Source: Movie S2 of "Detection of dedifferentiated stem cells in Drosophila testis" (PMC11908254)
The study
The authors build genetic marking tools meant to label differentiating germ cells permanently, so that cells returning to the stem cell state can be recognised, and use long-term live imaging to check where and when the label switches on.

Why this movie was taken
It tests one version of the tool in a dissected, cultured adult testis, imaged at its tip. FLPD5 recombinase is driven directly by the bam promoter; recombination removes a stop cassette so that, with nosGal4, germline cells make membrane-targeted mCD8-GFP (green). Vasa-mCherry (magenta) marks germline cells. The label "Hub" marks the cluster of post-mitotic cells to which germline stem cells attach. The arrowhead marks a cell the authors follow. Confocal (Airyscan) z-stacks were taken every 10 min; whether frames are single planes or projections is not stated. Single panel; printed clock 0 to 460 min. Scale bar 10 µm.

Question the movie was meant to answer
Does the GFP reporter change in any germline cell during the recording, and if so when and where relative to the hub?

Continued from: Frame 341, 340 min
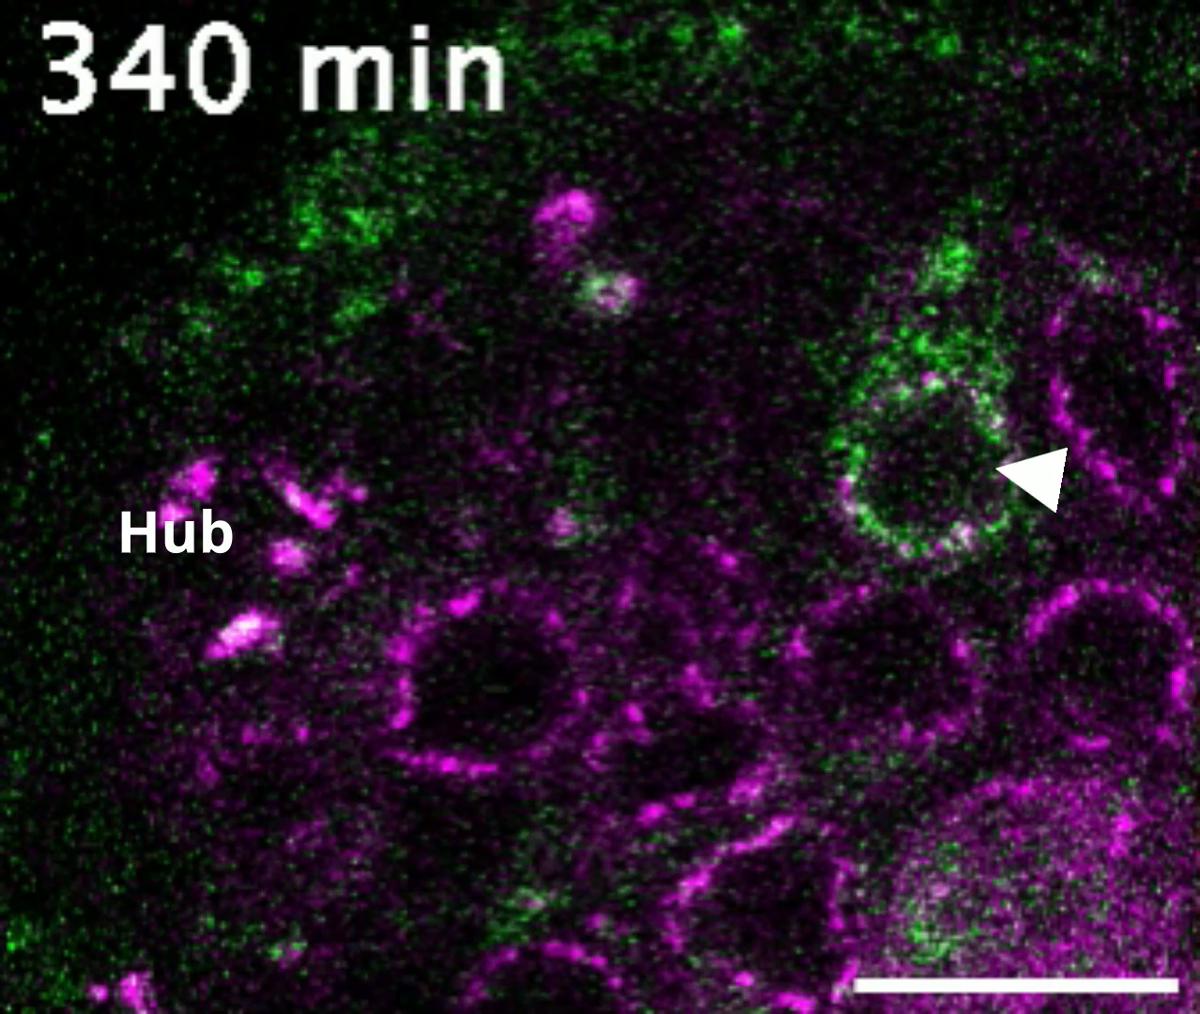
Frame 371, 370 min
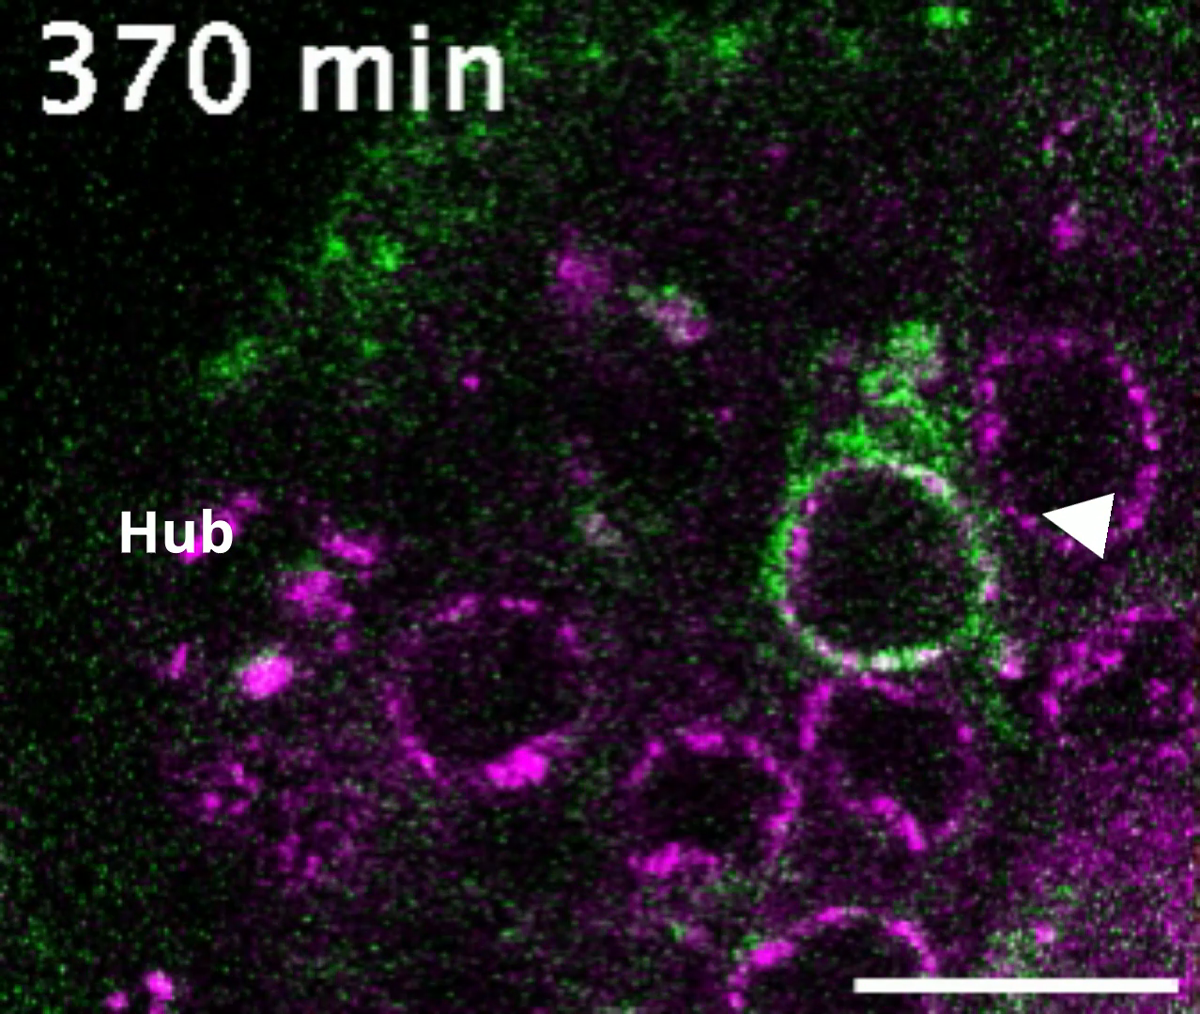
The followed germline cell is accumulating more reporter: mCD8-GFP strengthens around its nucleus, forming a bright, nearly unbroken rim with Vasa granules at 360 and 370 min, now roughly eight times the level on unlabelled nuclei. Once the stop cassette is gone, nosGal4 can keep driving synthesis, so a rising signal in nuclear envelope and ER is expected, although a more central section could sharpen the rim. GFP also fills cytoplasm toward the testis edge, and a thin extension appears on the hub-distant side, but no complete plasma membrane is traced. GFP lies outside Vasa on the hub-facing flank but not opposite at 370 min, so channel offset probably contributes.

The second labelled germ cell, beside the diffuse-Vasa domain about 21 µm from the hub, keeps a weak GFP rim along its Vasa ring from 350 to 370 min, about a third as bright. Its persistence makes reporter more likely than noise.

The followed nucleus narrows at 350 min, becomes pear-shaped at 360 min and is round by 370 min, consistent with passing compression or a changed section, not division. The cell then slides almost 4 µm sideways; its neighbour moves about 3 µm similarly and the hub region shifts less, so tissue movement is likely. It remains about 20 µm from the hub, while germ cells next to it still lack a GFP rim.

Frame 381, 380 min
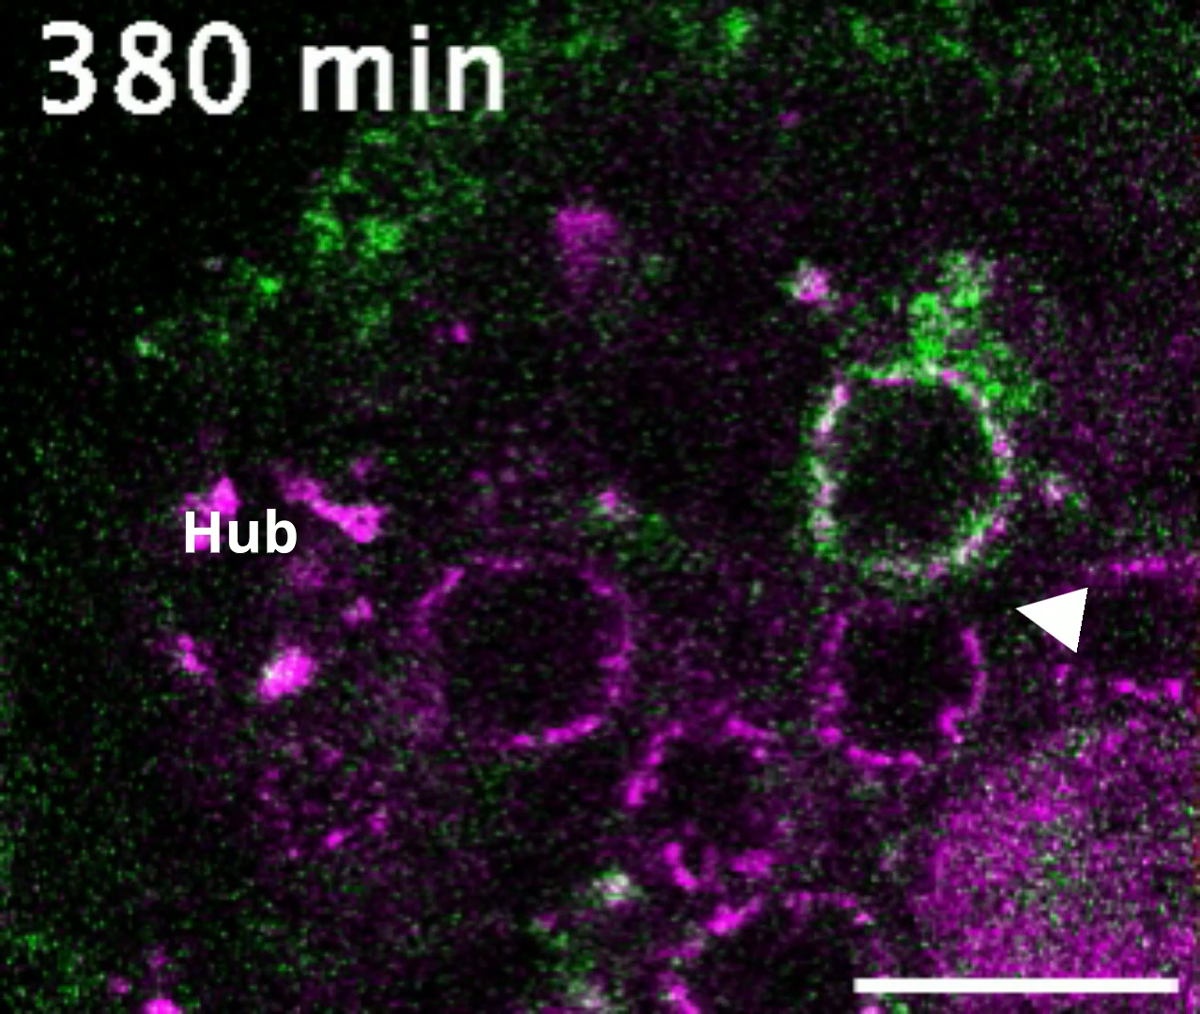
The followed germline cell keeps its reporter on at about the level reached at 360 to 370 min: at 380 min its perinuclear mCD8-GFP is within a few per cent of the previous time point, still roughly eight times that on unlabelled nuclei. The rise since the first ring has therefore levelled off for now, which could mean that synthesis is balanced by export and turnover, or that the section no longer gains. The thin hub-distant extension has left view. The GFP-filled cytoplasm stays on the side facing the testis edge. This persistence fits a real ER- or Golgi-rich pole, though no plasma membrane is traced.

On the hub-facing flank, GFP now overlaps the Vasa granules instead of lying outside them. The separation at 370 min was therefore probably movement between channels.

The cell shifts about 3 µm toward the testis edge. Its Vasa-ringed neighbour moves similarly and still lacks a GFP rim, while the hub-adjacent cell moves less, as expected of tissue deformation. The single nucleus remains 20 to 21 µm from the hub, with no division or return. More of the diffuse-Vasa domain comes into view, still without nuage rings and unexplained.

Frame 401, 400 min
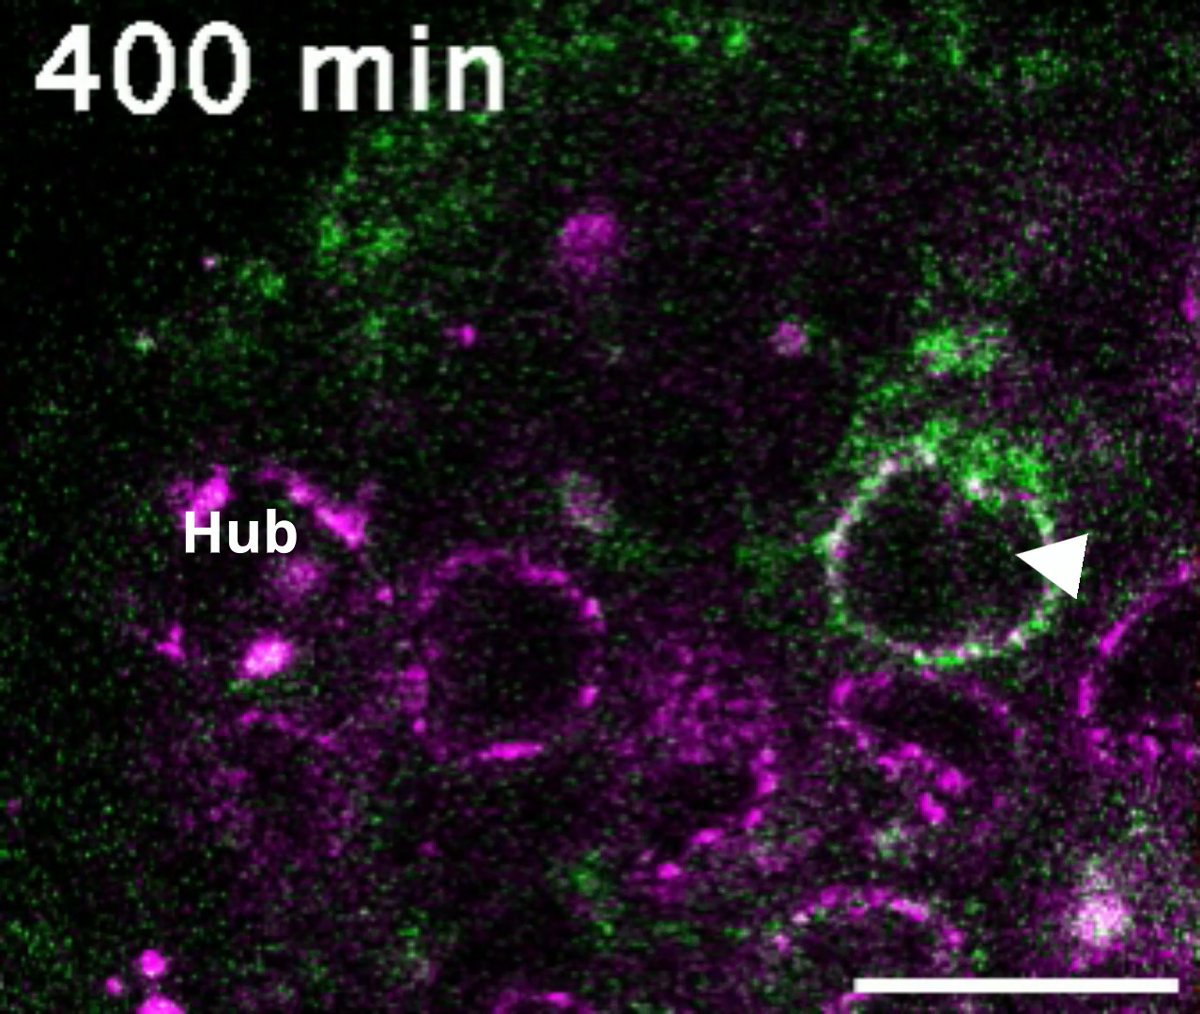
The followed germline cell keeps its reporter on: mCD8-GFP still rings its single nucleus at 400 min and fills cytoplasm toward the testis edge. Rim brightness has stayed nearly level since 360 min even as the section changed, so the cell is holding its reporter on a plateau after the earlier rise. The GFP-rich pole has persisted as the nucleus shifts, which supports a real ER- or Golgi-rich region. Part of it now curves out to a separate focus, perhaps the cell border or a vesicle, but no complete plasma membrane is outlined. The more weakly labelled germ cell about 23 µm from the hub still carries its GFP rim.

The followed cell barely moves until 390 min, then slides about 2.5 µm away from the testis edge. Its neighbour, which lacks a GFP rim, flattens from round to a crescent against it, probably compressed, though a changed section could contribute. Hub-adjacent germ cells hardly shift and lack perinuclear GFP. The followed cell remains just over 20 µm from the hub, without division or return.

The diffuse-Vasa domain fades and a compact spot bright in both channels appears there. Condensed, autofluorescent debris would fit the dying-cyst idea, but a new plane could equally expose it.

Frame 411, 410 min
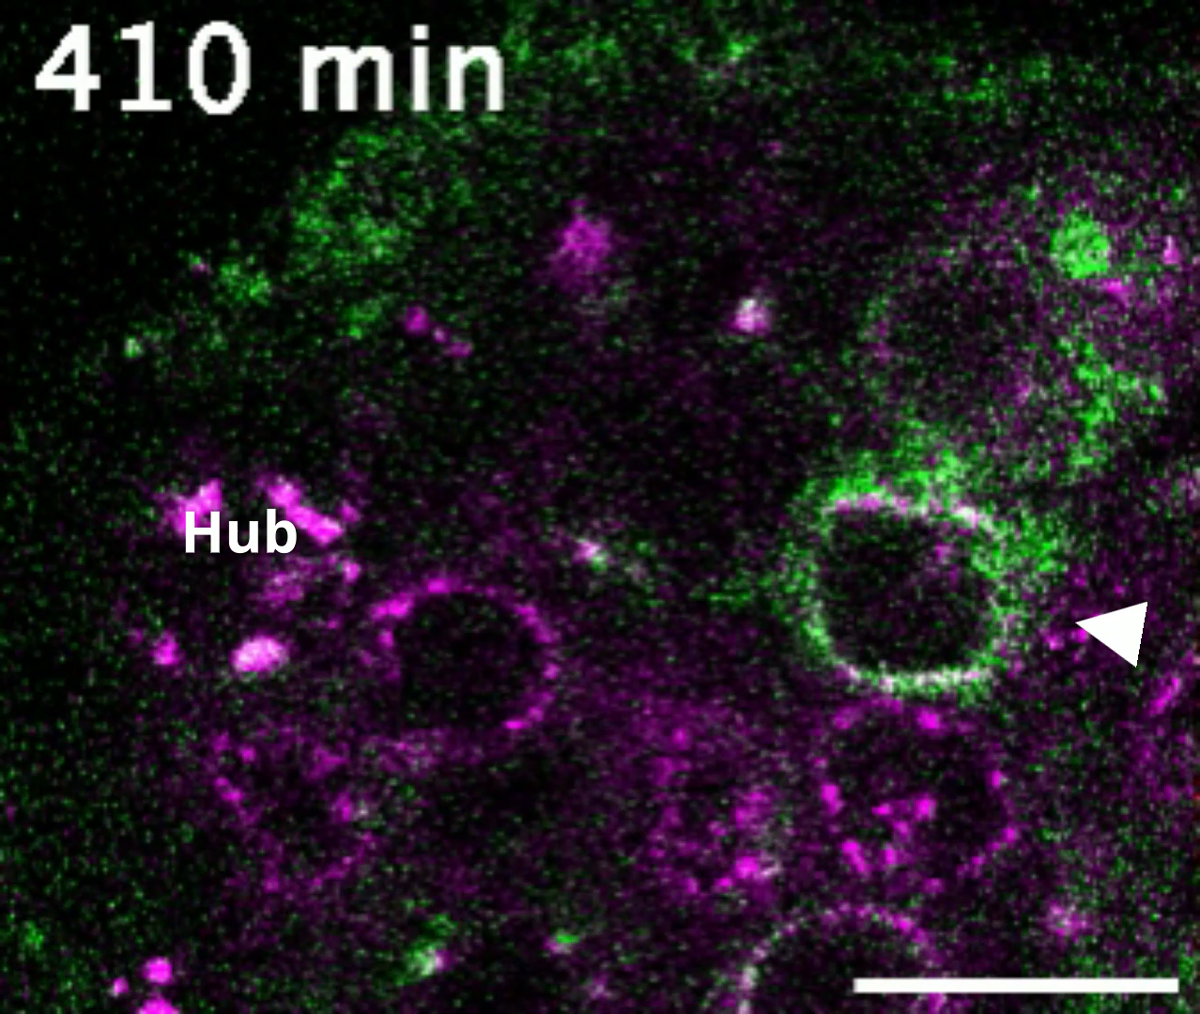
The reporter may be on in a further germ cell beside the followed one. At 410 min a dark, roughly nucleus-sized area comes into view toward the testis edge, rimmed by faint GFP and Vasa signal and flanked by brighter GFP patches. If this is a nucleus, the two cells could be cyst sisters sharing mCD8-GFP or its mRNA through a ring canal, or cells that recombined independently; no connection is visible, and sisters would not fit the authors' reading of the followed cell as a gonialblast. Some of what earlier notes called the followed cell's GFP-rich pole may then belong to this cell. A compact, round GFP body farther out could be a vesicle, Golgi or debris. The weakly labelled germ cell on the other side also keeps its GFP rim.

The followed cell stays in interphase, with a slightly smaller, squarer nucleus inside a thicker GFP rim, probably a changed section or compression. It shifts about 1.5 µm, partly hubward, but the hub-adjacent germ cell moves about 1 µm similarly, so this is not evidence of homing. It remains about 20 µm from the hub. Its flattened neighbour looks round again, with granules inside and no clear perinuclear GFP. The spot bright in both channels has nearly gone, which weakens its link to a dying cyst.

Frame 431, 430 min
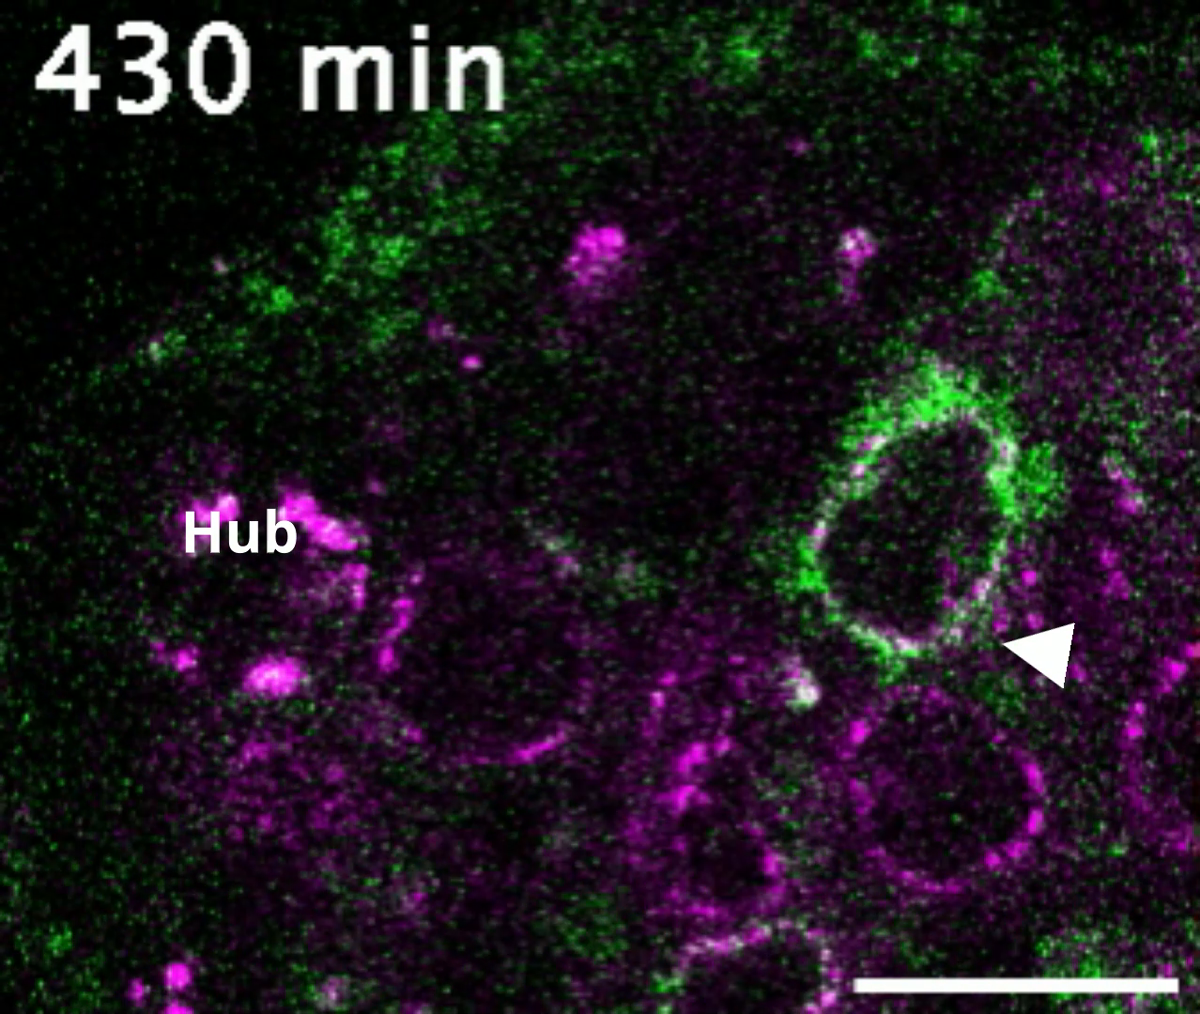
The followed germline cell keeps its reporter on in interphase: mCD8-GFP and Vasa granules still ring one dark nucleus at 430 min. The GFP-rich cytoplasm stays attached to this nucleus, as two clumps toward the testis edge at 420 min and a dense cap with a rounded side lump at 430 min. That fits its own ER or Golgi, so the 410 min suggestion that much of it belonged to a neighbour now looks less likely. The GFP patches around the supposed nucleus nearby mostly leave view, but a rounded, weakly Vasa-positive body remains there, with a thin GFP line along part of its edge at 430 min. It may be a cell seen in another plane, and its labelling remains untested.

The followed nucleus changes from square to a tilted oval and shifts about 2 µm toward the testis edge, more than its neighbour without a GFP rim. Local tissue deformation or a changed section could explain this. It remains 20 to 21 µm from the hub, without division or return.

The germ cell beyond that neighbour, at a similar distance from the hub, still carries a GFP rim along its Vasa ring at 420 and 430 min, as it has since about 340 min. It has very probably recombined too, with less GFP made so far.

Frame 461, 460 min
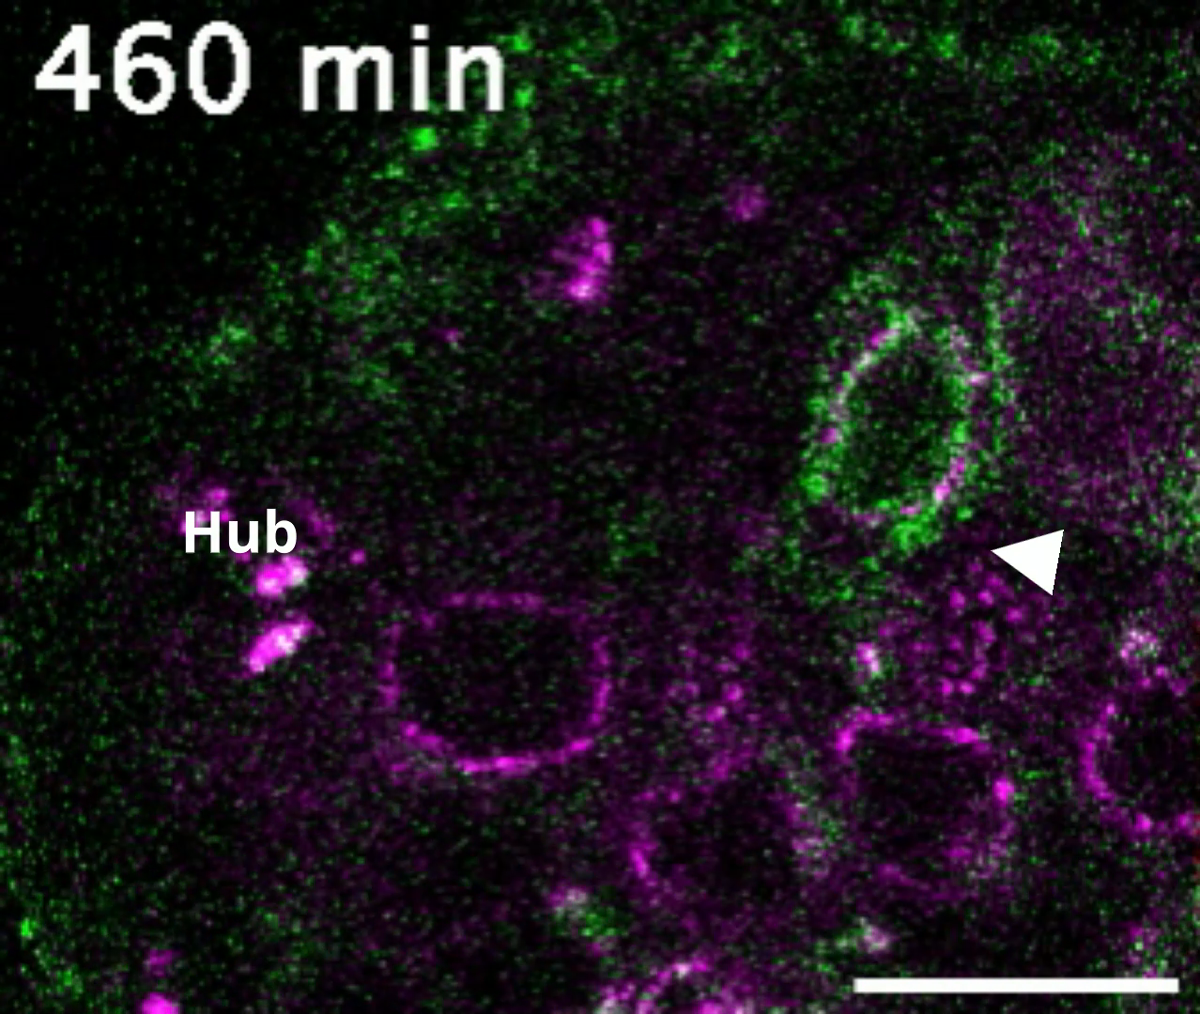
The followed germline cell ends the movie still in interphase with its reporter on: mCD8-GFP and Vasa granules ring one dark nucleus at 460 min. The ring is smaller from 450 min and slightly dimmer at 460 min, with more GFP speckle inside it, as a section nearer the nuclear cap would give. This does not show reporter loss. A thin GFP line, separate from the nuclear rim, runs at 450 and 460 min along the cell's border with the weakly Vasa-positive body toward the testis edge. That body is no brighter in Vasa than ordinary germ cell cytoplasm, so it is probably not the bright diffuse-Vasa domain of 300 to 390 min. The line could be the first plasma membrane signal, but a neighbouring or somatic membrane is possible.

The dense cap at 430 min thins by 440 min, leaving separate lumps that later fade, so treating all of it as this cell's ER or Golgi was too confident.

The nucleus slides about 2 µm toward the testis edge after 450 min, remaining about 20 µm from the hub, while a GFP-negative nucleus appears beside it. Hub-adjacent germ cells stay unlabelled. Overall, GFP first ringed this nucleus at 160 to 170 min, rose for about three hours and then held steady, away from the hub and without visible division or return.

